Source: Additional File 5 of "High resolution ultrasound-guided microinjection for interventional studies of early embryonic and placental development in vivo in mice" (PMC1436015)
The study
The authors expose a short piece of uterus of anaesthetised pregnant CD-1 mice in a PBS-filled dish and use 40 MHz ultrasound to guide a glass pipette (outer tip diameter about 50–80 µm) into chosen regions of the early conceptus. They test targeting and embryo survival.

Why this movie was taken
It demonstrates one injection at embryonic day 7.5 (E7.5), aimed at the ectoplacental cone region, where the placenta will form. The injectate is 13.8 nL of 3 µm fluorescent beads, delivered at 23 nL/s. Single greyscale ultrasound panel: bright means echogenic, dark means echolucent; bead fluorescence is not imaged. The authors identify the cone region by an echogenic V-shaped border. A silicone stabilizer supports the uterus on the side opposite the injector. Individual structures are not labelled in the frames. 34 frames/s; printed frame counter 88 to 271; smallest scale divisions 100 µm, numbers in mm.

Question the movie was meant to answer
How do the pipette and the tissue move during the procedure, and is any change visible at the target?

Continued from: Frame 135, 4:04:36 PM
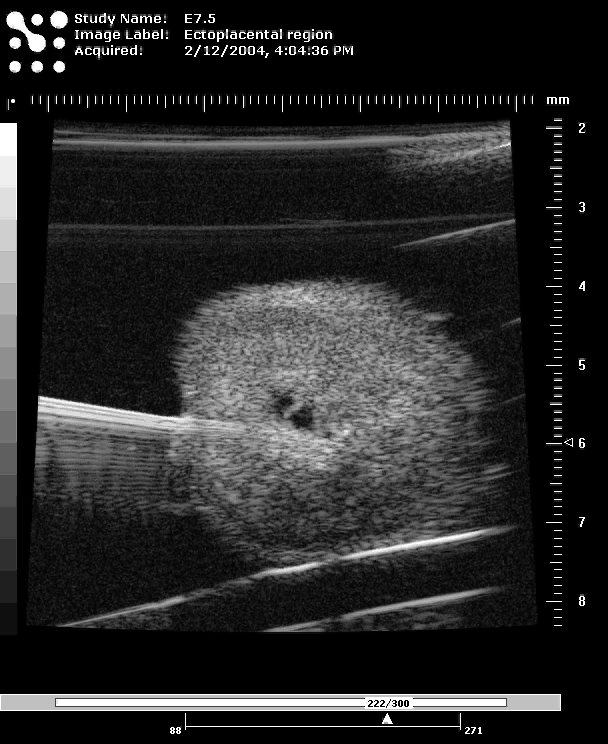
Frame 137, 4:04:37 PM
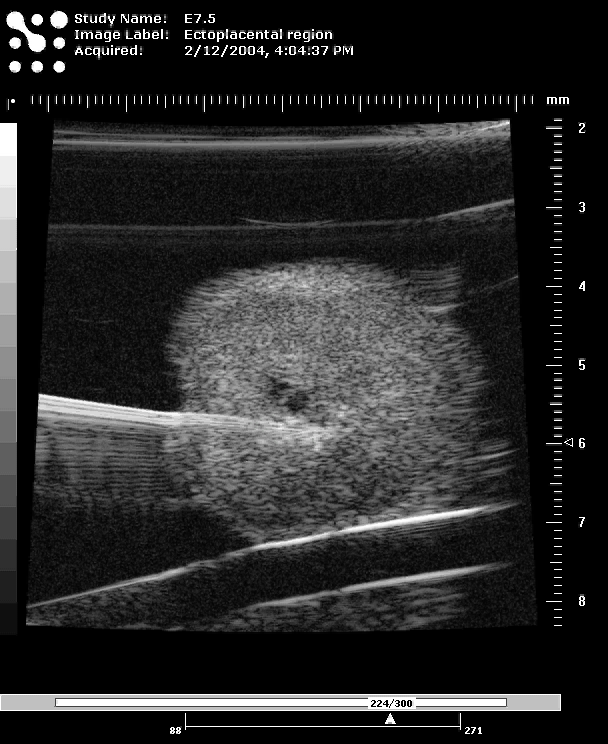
The mother's probable breath is now lifting the uterus at close to full speed. Over about 0.06 s, mostly in the second half, the support beneath rises roughly 0.35 mm on the pipette's side and a little less on the far side, recreating the tilt of the previous upstroke and supporting passive breathing.

The decidual surface rises about 0.23 mm, the lucencies about 0.2 mm and the outer shaft at most 0.05 mm. Stroma is therefore probably shearing across the embedded glass, which may hold its surroundings back. The near wall also shifts about 0.1 mm toward the pipette, so tissue may slide along the glass without the shaft advancing.

The buried glass reappears as a line ending in bright tissue just beyond and below the lucencies, again near the presumed cone border. The main lucency becomes smaller and less dark. Compression or fluid loss could do this, but it also looked broken on the last upstroke, so a changing section is likelier. Bead delivery remains unproven.

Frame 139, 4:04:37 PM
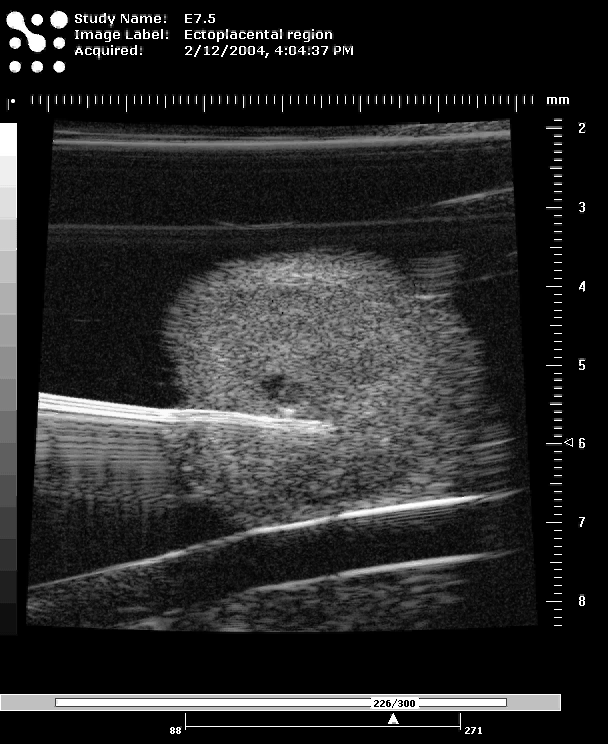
The mother's probable breath is still lifting the uterus but is slowing toward its peak. Over about 0.06 s the support beneath rises roughly 0.2 mm, about two-thirds of it in the first half and more on the pipette's side, so the tilt grows. The decidual surface and lucencies rise about 0.1 mm, while the outer shaft does not move.

The buried glass rises slightly and curves just inside the wall, probably because lifted stroma bends it. It brightens into a sharp line ending past the lucencies without advance of the shaft, so the tissue has probably carried it into plane.

The main lucency stays small and the second nearly disappears. A bright patch emerges between the lucency and the glass, while the points beyond and below the glass fade. The previous upstroke brought the same patch and losses at about this phase, so breathing-driven change of section explains them better than fresh beads or fluid loss. At most 1.4 nL could enter here; delivery remains unproven.

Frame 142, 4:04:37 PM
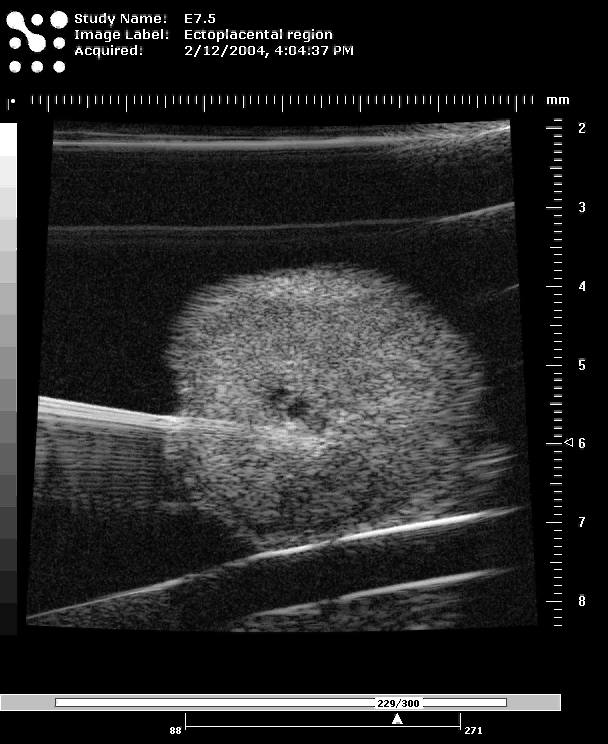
The mother's probable breath has peaked and reversed, so the uterus is again sinking away from the transducer. The support beneath hardly moves for about 0.03 s, then falls at nearly constant speed, ending about 0.3 mm lower on the pipette's side and 0.25 mm on the far side. This turnover follows the last by about 2 s, reinforcing passive breathing over myometrial contraction.

The decidual surface and lucencies fall about 0.2 mm while the outer shaft stays fixed, so the buried glass may still be restraining nearby stroma relative to the support. The inner glass first sinks with the tissue, then abruptly fades in the last frame; with no retreat of the shaft, it has probably left the image plane.

The second lucency reopens, so the earlier narrowing was not lasting fluid loss. A broad bright patch remains beneath the lucencies, around the former tip. Beads could contribute, but presumed cone border or residual glass echo explains it equally well. Delivery remains unproven.

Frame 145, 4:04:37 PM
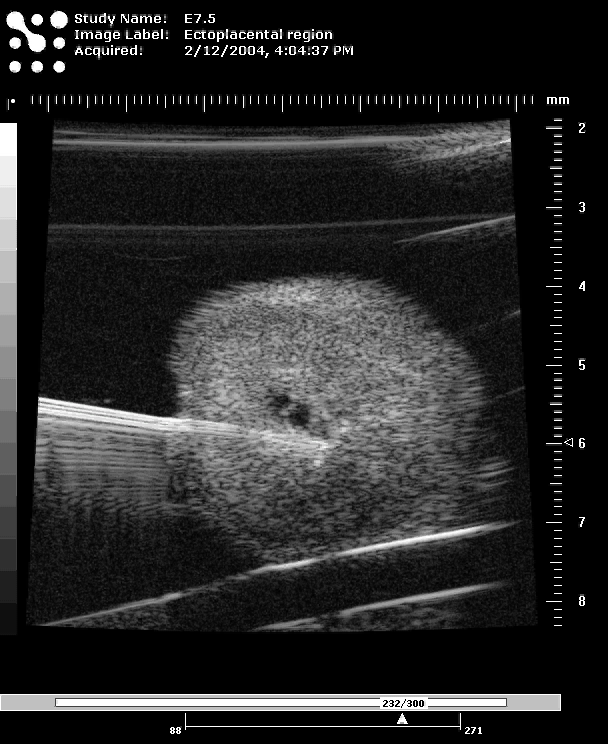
The mother's breath stroke is running down, and the uterus is settling back toward rest. Over about 0.09 s the support beneath sinks 0.15-0.2 mm, about half of it in the first 0.03 s, a slowing that matches the previous two downstrokes and again fits passive breathing. The decidual surface falls about 0.1 mm and the lucencies slightly less, while the outer shaft does not move, so the buried glass may still be restraining nearby stroma.

The inner glass fades, then returns as a sharp line ending in the bright tissue just beyond and below the lucencies. This confirms the last fade was not withdrawal, and suggests that glass contributed to the broad patch around the former tip.

The lucencies darken and sharpen, and two bright points again flank the tip. The lower one sinks with the tissue, which suits cone border or beads lodged there, but similar points appeared at this phase of the last breath, so bead delivery remains unproven. The cavities remain open, without obvious swelling or collapse.

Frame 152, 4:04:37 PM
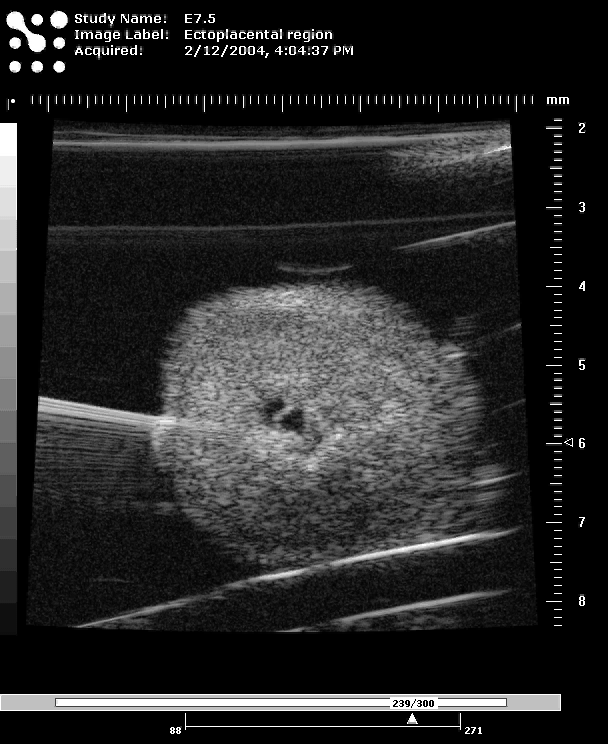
The decidua is being tugged outward as the pipette starts to withdraw. After about 2.6 s without movement, the repeated echoes trailing the shaft begin to shift backward, by at least 0.2 mm within the 0.21 s shown. The wall where the glass enters is drawn out by about 0.15-0.2 mm along the shaft, bulging as a small collar. The surface and lucencies follow by about 0.1 mm, while the far side hardly moves. Stroma gripping the glass explains this graded stretch, as in the earlier pullback. The slow end of the breath, which lowers the support and decidual surface about 0.1 mm, should not tent the wall alone.

The inner glass fades without clearly shortening from the tip, so the pull may also have carried it out of plane. The hold that has just ended was more than four times the 0.6 s needed for the dose, so injection was probably complete before this pull, although no release was seen.

The bright points beyond the glass persist and move with the tissue, outlining a plausible V-shaped cone border. The lower point is therefore unlikely to be just the glass tip, but cone tissue and beads remain indistinguishable. The lucencies stay open.

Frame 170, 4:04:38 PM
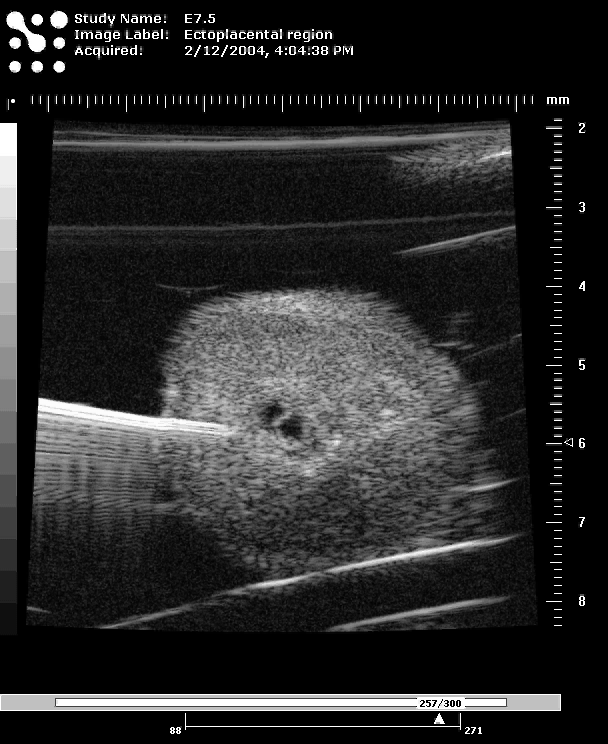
The decidua is stretched further and then slides back along the glass as the pipette completes its first long stroke of withdrawal. In the first 0.2 s the entry wall is drawn out by another 0.15 mm and the lucencies follow by about 0.13 mm. Over the next 0.2 s or so the wall eases back by about 0.15 mm, mostly gradually, so the stroma's grip probably gives way by slipping rather than in one snap.

The glass shows this in the frames where it lies in plane. Its end passes the near edge of the lucencies about 0.12 s into the interval and then stops about 0.9 mm inside the wall and 0.4 mm short of them, roughly 1.2 mm back from its former place beneath them. It stays there for the last 0.2 s while the shaft is still. The support beneath sinks only about 0.1 mm, so late exhalation cannot explain the stroke.

Between neighbouring frames the bright collar at the wall disappears when glass is seen and returns when it is not, and the main lucency swaps between septate and ringed forms. Both are alternating sections rather than release or fluid change. The bright points in the presumed cone border persist with the glass well away from them, so they are tissue or beads rather than tip. The lucencies remain open, without obvious collapse; delivery is still unproven.

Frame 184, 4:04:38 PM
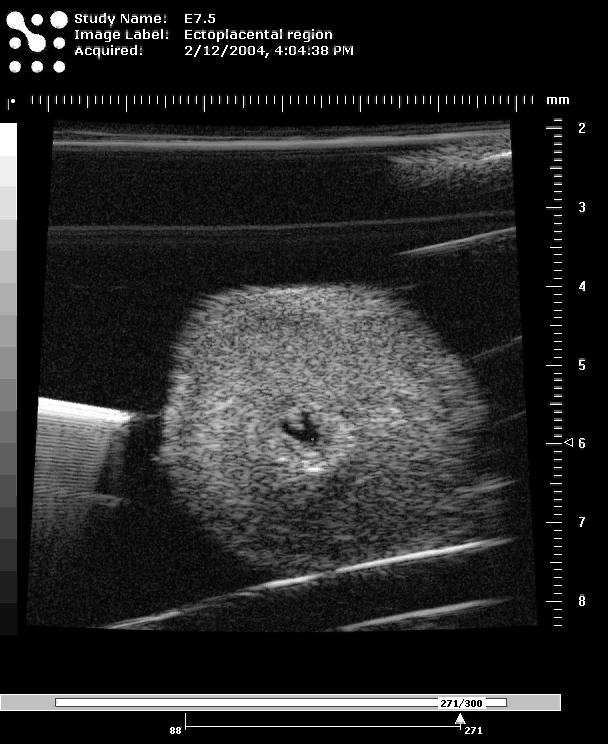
The decidua is releasing the pipette: over about 0.41 s the thick glass echo retreats roughly 1.3 mm, from deep stroma to 0.4 mm outside the wall, after resting for its first two frames. While the glass slides out, the wall is drawn out by only about 0.05 mm and the lucencies do not move, so the stroma now grips weakly. As the end clears the wall, the surface and lucencies spring about 0.1 mm inward, fitting elastic tissue letting go. The support beneath barely moves, so breathing cannot explain this. A thin echo still bridges to the wall, so a fine tip, a tissue strand or leaking fluid may remain there.

The main lucency keeps alternating between its septate and ringed forms until the glass clears the wall. Within one frame it then becomes a branched space with a small bright echo at its edge, and stays so for the last five frames. Its dark area is about the same as before, so the timing points to relaxed tissue and a changed section rather than measurable fluid loss. The bright spots beneath it resemble those at the movie's start, and they outlast the glass, so they are cone tissue, beads or both. The conceptus stays open without gross collapse or swelling, but this movie alone does not prove delivery.

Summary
The E7.5 conceptus lies within decidua, the packed uterine stroma in which trophoblast of the ectoplacental cone, a placental precursor, invades. Over less than 6 s (clock 4:04:32–38), the decidua behaves as a soft elastic solid that grips glass. The pipette has probably already pierced the wall when the movie opens: a thin echo lies inside, and no sudden give follows. At about 4:04:33 it advances roughly 0.7 mm and carries the entry wall 0.35 mm inward. It pauses, then draws back about 0.45 mm, and the wall recoils with it. Its tip is then about 2 mm inside, in echogenic tissue just below the lucencies, the presumed cone border.

The shaft next stays fixed for about 2.6 s, over four times the 0.6 s needed for the dose, so injection probably falls in this hold. Two probable maternal breaths, peaking about 2 s apart, lift and lower the uterus past it. From about 4:04:37 the pipette withdraws in two strokes, with a pause in between: first about 1.2 mm, stretching the wall outward by about 0.3 mm, then out to 0.4 mm beyond the wall by 4:04:38.

The lucencies, probably conceptus fluid spaces, change appearance but stay open. No clear myometrial contraction appears, although under 6 s is short for detecting one.

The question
Partly answered. Motion is clear: the decidua is pushed inward (about frames 97–127), recoils as the pipette backs off (136–143), is carried by probable breathing (150–173 and 219–239), and is stretched and released during withdrawal (233–271). Frame 226 shows the glass crossing about 2 mm of tissue to just beyond the lucencies.

No lasting change can be attributed to injectate. Ring-and-core and septate views of the main lucency often swap between consecutive frames, so they are neighbouring sections. Its dark area is about the same before, during and after the hold. In the authors' amniotic-cavity clip, echoes partly fill the dark space after injection, so a large bead load inside these lucencies should have shown. The cone border is already echogenic, and its brightness does not rise; beads lodged there could go unseen. Placement near the presumed cone is supported, bead delivery is not. Fluorescence histology would be needed.

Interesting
1. The decidua grips the glass, stretches and recoils, and grips less during the final exit. Its cohesive stroma, matrix or the overlying myometrium could carry this load, and recoil might help close the track. The grip is fairly certain; its source and any sealing are guesses. Force-recorded punctures with and without myometrium or matrix digestion, followed by track histology, would test this.

2. Probable breathing moves stroma up to about 0.5 mm past held glass, a possible source of local cell damage. The surface here rises only about two-thirds as far as the support beneath it, whereas both rise equally in the authors' clip without a pipette, so the glass probably tethers the tissue; support geometry could contribute. Injury is not shown. Similar lifts recur every 2 s or so in the other injection clips, but breathing itself was not recorded. Recording respiration, gating insertion to the pause and comparing cell death and embryo survival would test it.

3. The main lucency turns branched in the frame when the glass clears the wall, with a small echo at its edge. Recoil bringing another section into view is likeliest, but displaced membranes, debris or a few beads are possible; confidence is low. Three-dimensional ultrasound before and after sham, vehicle and bead injections, then sectioning, would separate these.

